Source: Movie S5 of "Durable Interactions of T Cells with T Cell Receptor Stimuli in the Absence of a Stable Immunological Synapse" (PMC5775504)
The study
The authors film freshly isolated human and mouse T cells on surfaces or cells that stimulate the T cell receptor. They ask how T cells interact with the stimulus (stable contact, called a synapse, or motile contact, called a kinapse) and how long the interactions last. Most of the work uses flat coated glass or printed spots of anti-CD3 antibody.

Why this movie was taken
It moves from flat surfaces to real antigen-presenting cells in 3D. Human naive CD8 T cells (green) are with mature monocyte-derived dendritic cells (magenta) in a collagen matrix. The dendritic cells carry the anti-CD3 antibody Okt3, held by their Fc receptors, as the stimulus. The chemokine CCL19 was added to the collagen. The colours identify cell type; they do not report signalling. Single 3D rendered view with axes in µm; 91 frames, about 1 min apart by the printed clock, covering 1.5 h. Scale bar 40 µm.

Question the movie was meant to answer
How do naive CD8 T cells behave, in shape, movement and contact, around dendritic cells carrying the stimulus?

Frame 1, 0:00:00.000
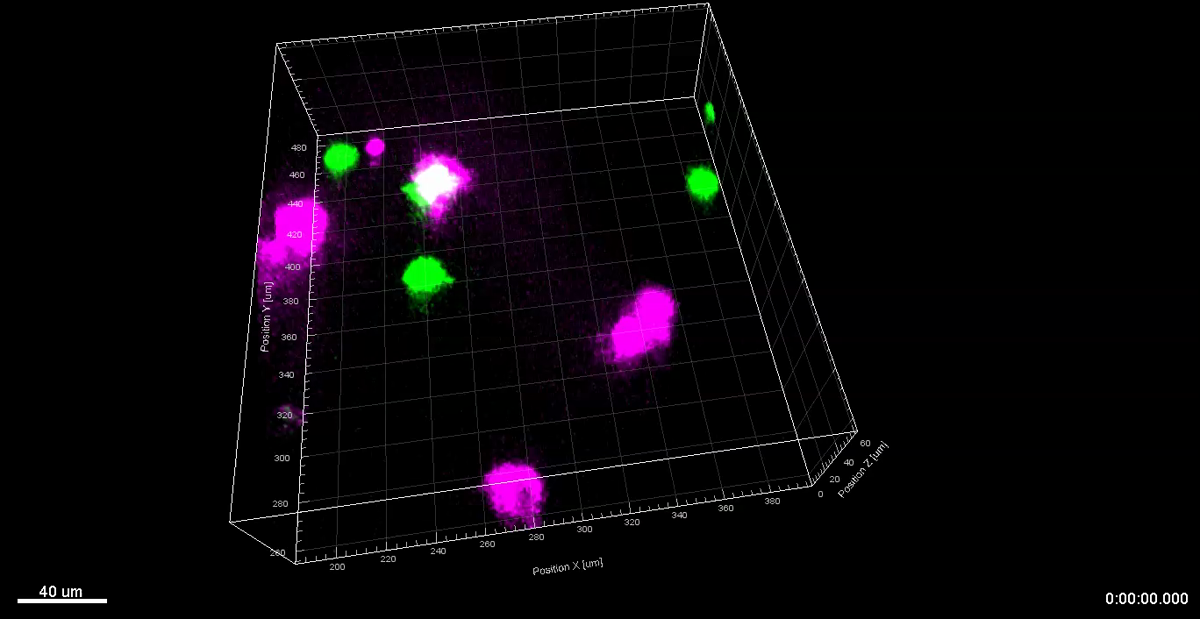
Naive CD8 T cells search for antigen by crawling over dendritic cells, and here the two share a 3D collagen matrix. In lymph nodes, CCL19 acts through CCR7 on naive T cells to keep their actin polarised and the cells moving, and in a confined fibre mesh they can crawl with little adhesion. The opposing signal comes from Okt3 held on the dendritic cells' Fc receptors: it binds CD3 and triggers the T cell receptor whatever its specificity, so potentially any T cell that touches a loaded dendritic cell can be stimulated. The experiment asks whether that signal makes a T cell stop and form a stable synapse, or keep moving across the dendritic cell as a kinapse.

At the start, the T cells are sparse and several sit apart from any dendritic cell. Most are compact and rounded, but one in open matrix extends a short pointed process, perhaps an early protrusion or a trailing tail; one frame cannot give its direction. Another T cell overlaps a dendritic cell, with part of its body projecting beyond it. This is probably a contact already under way, though in a projected view one cell could lie in front of the other. The dendritic cells are larger and irregular, and two appear joined or closely apposed.

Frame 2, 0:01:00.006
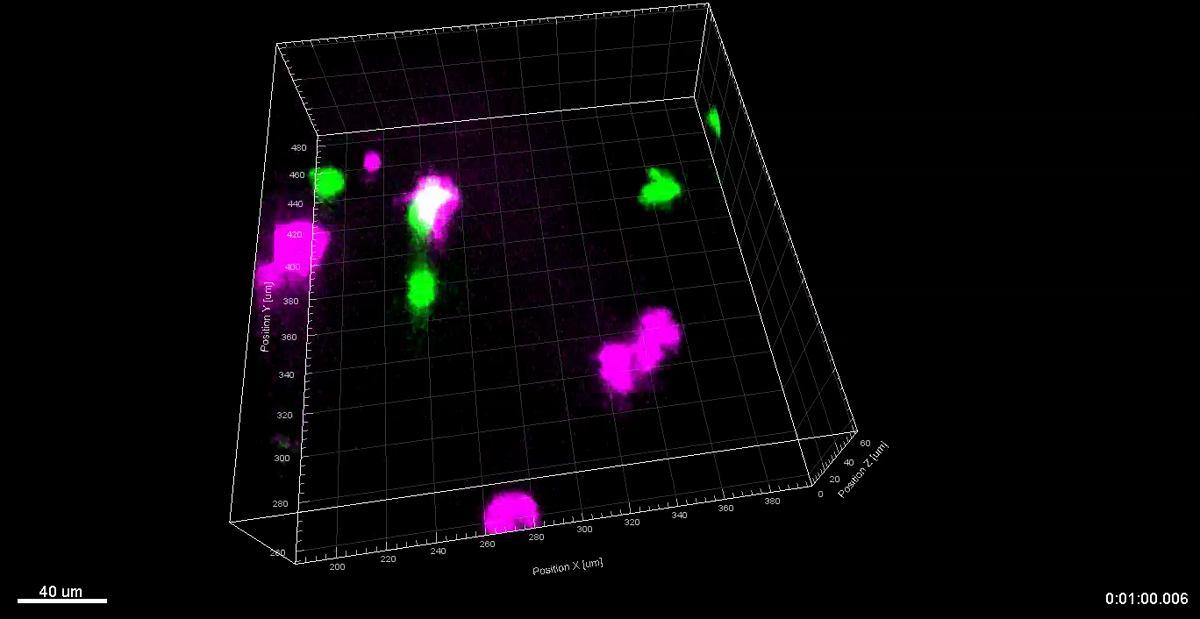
The naive CD8 T cells already differ in behaviour, one migrating quickly while another stays with a dendritic cell. Nearly every cell shifts the same way by roughly 10 µm, so the gel or stage probably drifted, and only movement beyond that counts as migration. By that measure, the T cell in open matrix, on the side of the volume away from the T cell–dendritic cell contact, crawls close to 20 µm in a minute if it is the same cell. It changes from round to irregular with a blunt projection, which fits amoeboid crawling, probably driven by actin protrusion and myosin contraction with CCL19 support.

The T cell overlapping a dendritic cell stays with it through the shift, making real contact more likely, though one minute cannot separate synapse from kinapse. Below it, the free T cell loses its pointed process and narrows with little net travel, so the process was probably a transient protrusion. The paired dendritic cells now show a clearer cleft, perhaps reshaping or partly separating.

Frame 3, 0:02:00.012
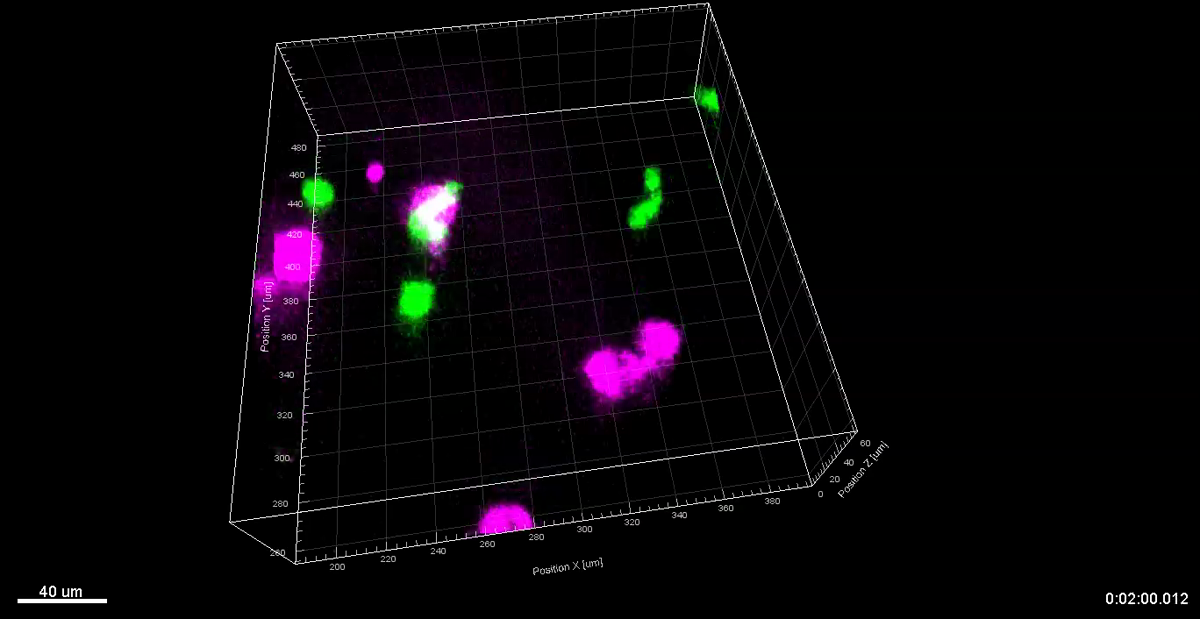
The naive CD8 T cell that keeps company with the dendritic cell is not parked on it: it is reshaping across its surface. Its overlap with the dendritic cell has changed from a compact patch to a bent band, and a T cell tip now emerges on the far side while the body remains at the near edge. Actin-driven spreading or crawling along the dendritic cell would do this, so the contact now looks more kinapse-like, although one step cannot exclude early synapse spreading, or a second T cell behind.

In open matrix, the migrating T cell stretches to nearly 30 µm with a narrow waist, probably squeezing through a collagen pore. Beyond the smaller shared drift it travels only a few micrometres, so its earlier speed is not sustained. The free T cell below the contact rounds up and stays put. The paired dendritic cells are rounder but remain linked by a narrow bridge.

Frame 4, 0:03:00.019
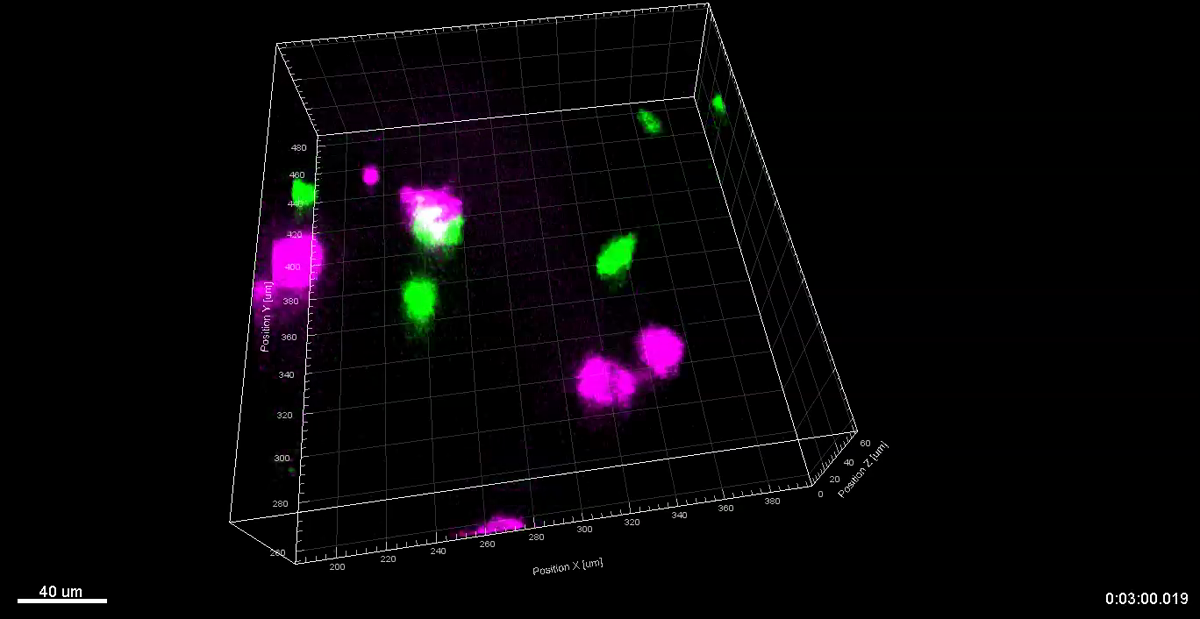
The naive CD8 T cell in open matrix appears to be released from its constriction and moves on. It contracts from the stretched, waisted form into a compact, pointed body about 20 to 25 µm farther along, well beyond the few micrometres of shared drift, and toward the paired dendritic cells. Its lower lobe was probably the front, with myosin contraction pulling up the rear. A small T cell now visible behind it complicates this: it may have entered from outside the volume, or the two earlier lobes may have been separate cells parting.

The T cell on the dendritic cell keeps its contact for a third minute but relocates. The far-side tip is gone, and its body now lies along the dendritic cell's lower rim, while the dendritic cell broadens away from it. This weakens progressive synapse spreading and favours a motile, kinapse-like contact.

The paired dendritic cells lose most of their bridge, probably by one retracting a process. The free T cell below the contact still stays put.

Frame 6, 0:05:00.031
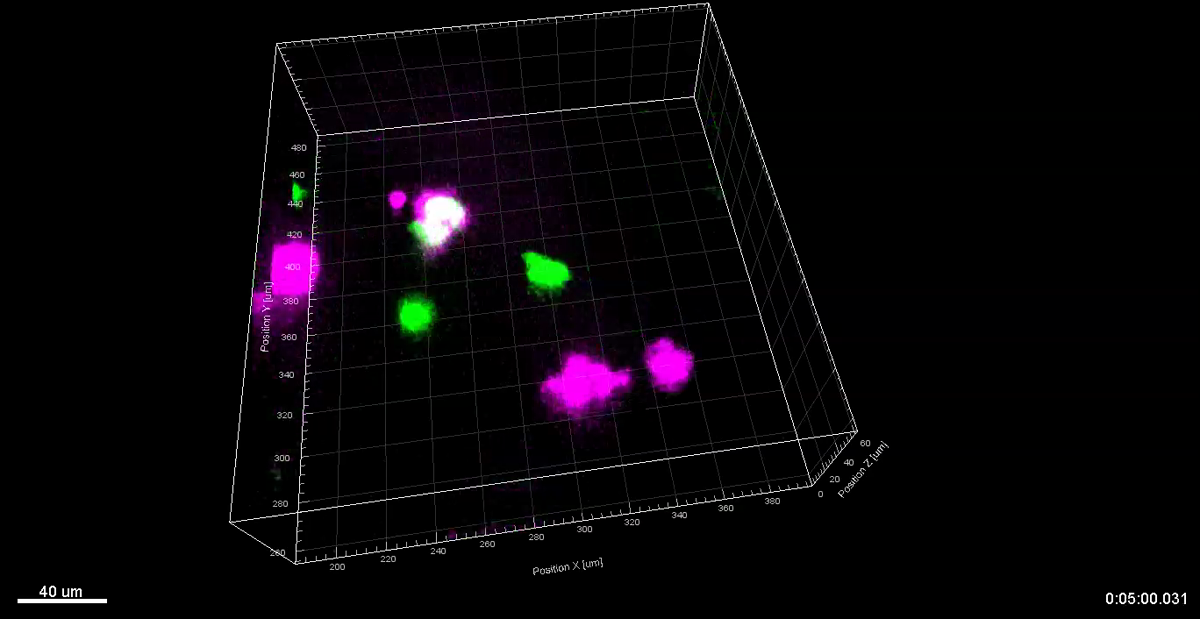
The migrating naive CD8 T cell turns rather than engaging the paired dendritic cells. It covers about 10 µm in the first minute and nearly 25 µm in the second, staying tens of micrometres from them and heading toward the T cell–dendritic cell contact, so its approach was not sustained. A thin process trails behind it midway and is then withdrawn, probably by myosin-driven rear retraction, leaving a compact cell with a pointed front.

The T cell on the dendritic cell extends its contact to at least five minutes without settling. Its body shifts from the lower rim to one side, then overlaps most of the dendritic cell, leaving only a small tip outside. This is further support for a kinapse, though part of the final overlap may reflect the dendritic cell becoming more compact or a change in depth. A small round body with the dendritic cell label, about 10 µm across and well clear of this host since the start, moves roughly 15 µm in the first minute to lie at its side. It may be a fragment or small cell drawn in by a process too thin to resolve.

The free T cell sends out a brief point and rounds up again, with little travel. The paired dendritic cells are now separate, one extending processes on both sides. The small T cells at the far edge vanish, probably leaving the imaged volume.

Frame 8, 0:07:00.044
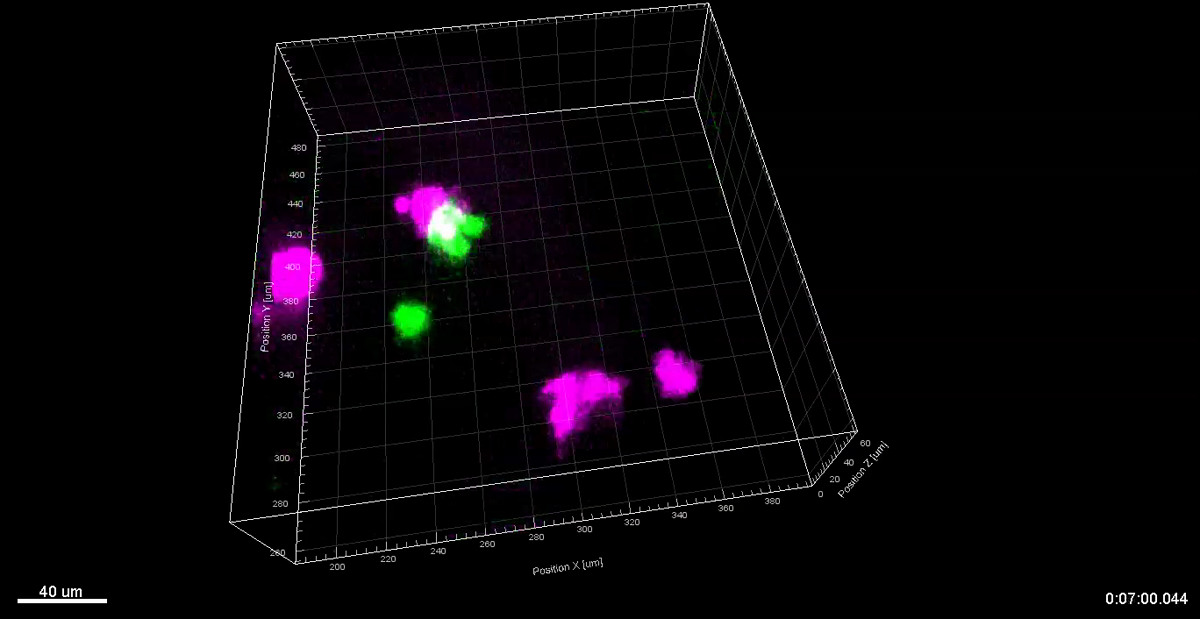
The migrating naive CD8 T cell reaches the T cell–dendritic cell contact, so one dendritic cell now probably carries two T cells. It first stretches to nearly 30 µm with two lobes and a narrow waist, much like its earlier squeeze, then covers roughly another 20 µm to the dendritic cell's near side. The repeated shape favours one cell deforming, probably through a collagen pore, over two cells parting. Mature dendritic cells can secrete CCL19 themselves, so attraction is possible, but a chance encounter fits as well.

The T cell signal changes from covering most of the dendritic cell to lying along one side, with two lobes projecting beyond it. These may be the resident and the newcomer or two parts of one cell, so their identities are now uncertain. If the resident remains, its contact reaches seven minutes and is still mobile.

The free T cell stays put. The larger of the formerly paired dendritic cells reshapes, projecting a long tapered process into the matrix.

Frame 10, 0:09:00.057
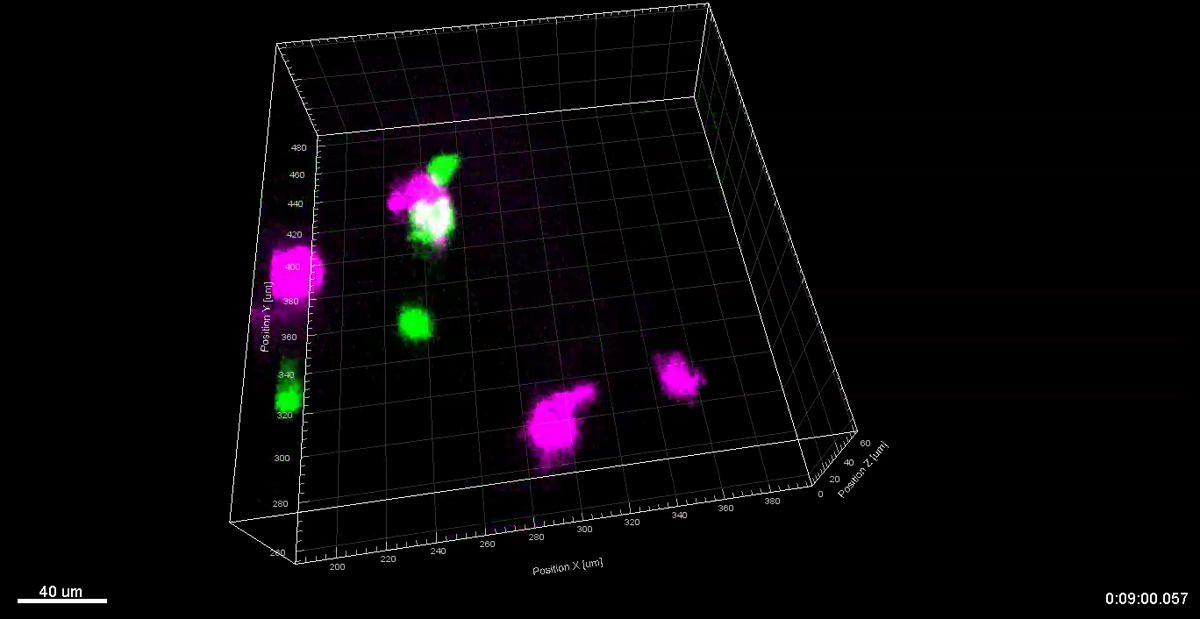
The two naive CD8 T cells on the shared dendritic cell now separate, confirming that at least two were present. One glides along the dendritic cell's side at roughly 15 to 20 µm per minute and by nine minutes projects from its far end, touching only by its base with its pointed tip outward. This is kinapse-like: touching an Okt3-loaded cell has not arrested it, perhaps because CCL19-supported motility outweighs the stop signal so far. Its unbroken course suggests it is the newcomer, but identities could have swapped in the overlap.

The other T cell stays over the dendritic cell's lower part, broad and still reshaping. If it is the resident, its contact reaches nine minutes and has slowed, though two minutes cannot establish a synapse.

Another T cell appears near the volume edge, advancing roughly 10 to 15 µm with a dimmer trailing part. The free T cell stays round and in place. The larger formerly paired dendritic cell gathers its body and keeps one stout process.

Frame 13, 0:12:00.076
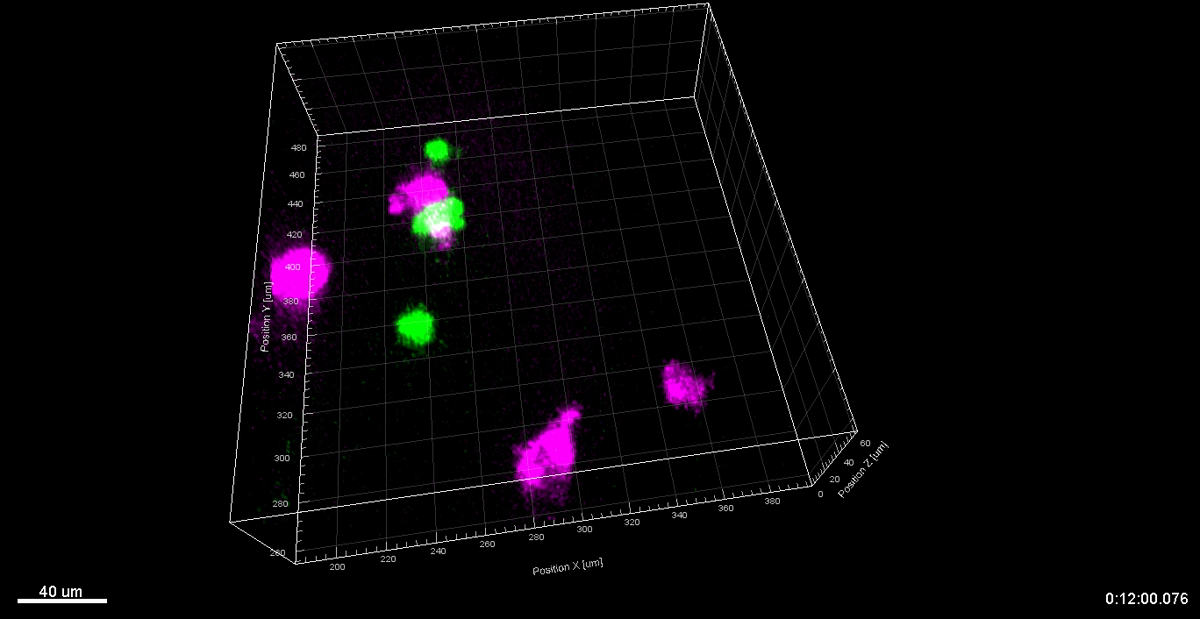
One naive CD8 T cell leaves the shared dendritic cell while the other stays. The cell at the dendritic cell's far end clears it within the first minute, so if it is the newcomer, its contact lasted only about three minutes. This supports a brief kinapse with Okt3 failing to hold it. It then barely advances, broadening sideways and becoming compact just beyond a gap of several micrometres. It may be repolarising or held by the collagen, and part of its smaller outline could be a change in depth.

The other T cell keeps its place over the dendritic cell's lower half. It pushes a lobe out sideways, draws it in, then broadens into a lobed band. If it is the resident, contact reaches twelve minutes, now reshaping more than travelling, which could be an emerging synapse with active edges.

The free T cell stays round and still. The edge T cell hesitates for a minute, then resumes its course along the edge by about 15 µm and vanishes, probably leaving the volume. The larger formerly paired dendritic cell crawls 10 to 15 µm, its process thinning behind it like a tail.

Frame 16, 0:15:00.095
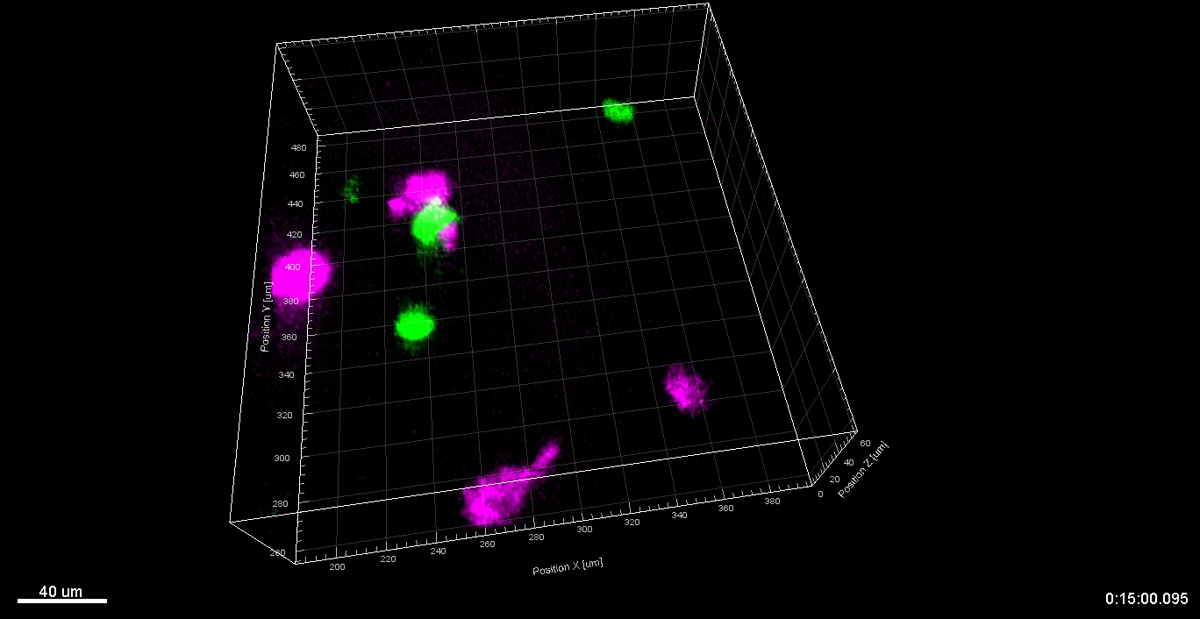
The naive CD8 T cell on the shared dendritic cell becomes less exploratory. It draws in its side lobes and rounds up over the lower half, staying there to the end. If it is the resident, contact reaches fifteen minutes. Keeping its place while compacting fits a developing synapse, though rounding alone could also be reduced motility.

The T cell that had left stretches back to touch, or nearly touch, the dendritic cell's far end at thirteen minutes, then disappears within a minute. It probably left the nearby volume edge, but it could be hidden behind the dendritic cell, so the detachment may not have been final. A dim T cell appearing to one side could be this cell or another entering.

A new T cell comes in at the far corner, crawling roughly 20 µm per minute. The free T cell makes one brief point and rounds up. The larger formerly paired dendritic cell keeps crawling, about 20 µm in all, its thin process drawn along behind, probably by rear contraction; CCL19 can also drive mature dendritic cells through CCR7.

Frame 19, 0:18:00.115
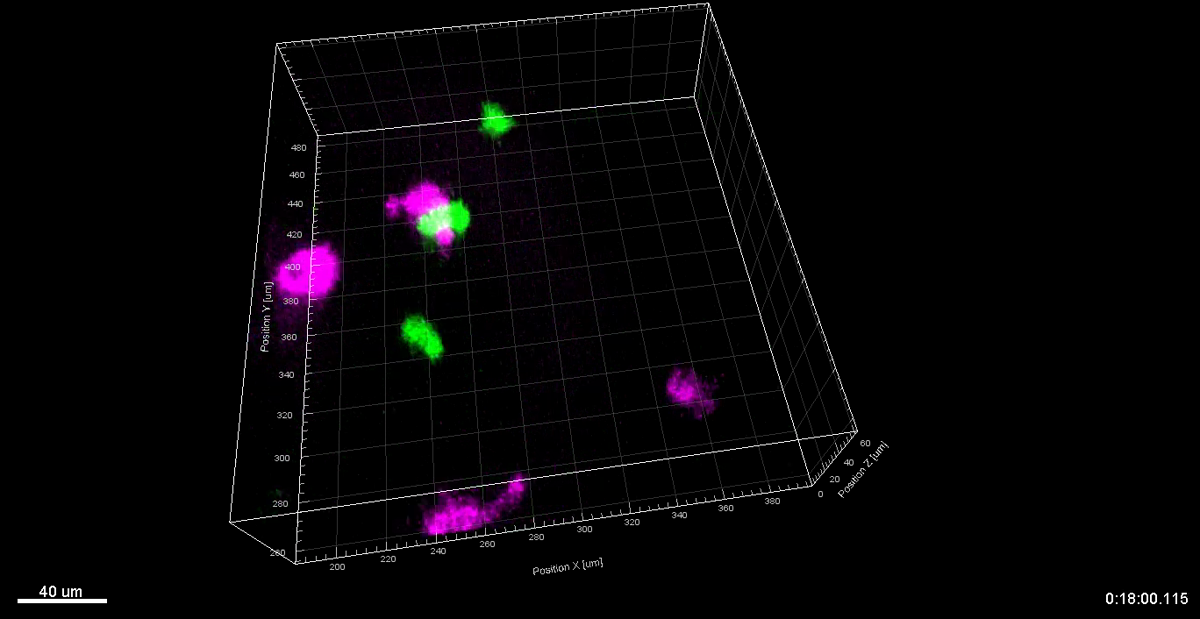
The naive CD8 T cell on the shared dendritic cell is held but not immobilised. Its compaction at fifteen minutes did not last: it pushes out a side lobe within a minute and by eighteen is broad and two-lobed, half over the dendritic cell and half beyond it. If it is the resident, contact reaches eighteen minutes, with actin-driven reshaping around a retained attachment. That weakens my suggestion of a settling synapse, although a second T cell hidden earlier could form the outer lobe.

The new arrival keeps crawling at roughly 20 µm per minute and closes on this pair, still tens of micrometres away. Its steady course fits persistent amoeboid migration; attraction is possible but unproven.

The free T cell stays round until seventeen minutes, then stretches into a bent, two-lobed form, probably repolarising, with little net travel. The crawling dendritic cell continues toward the volume edge, its process still trailing, and is probably now partly outside the volume.

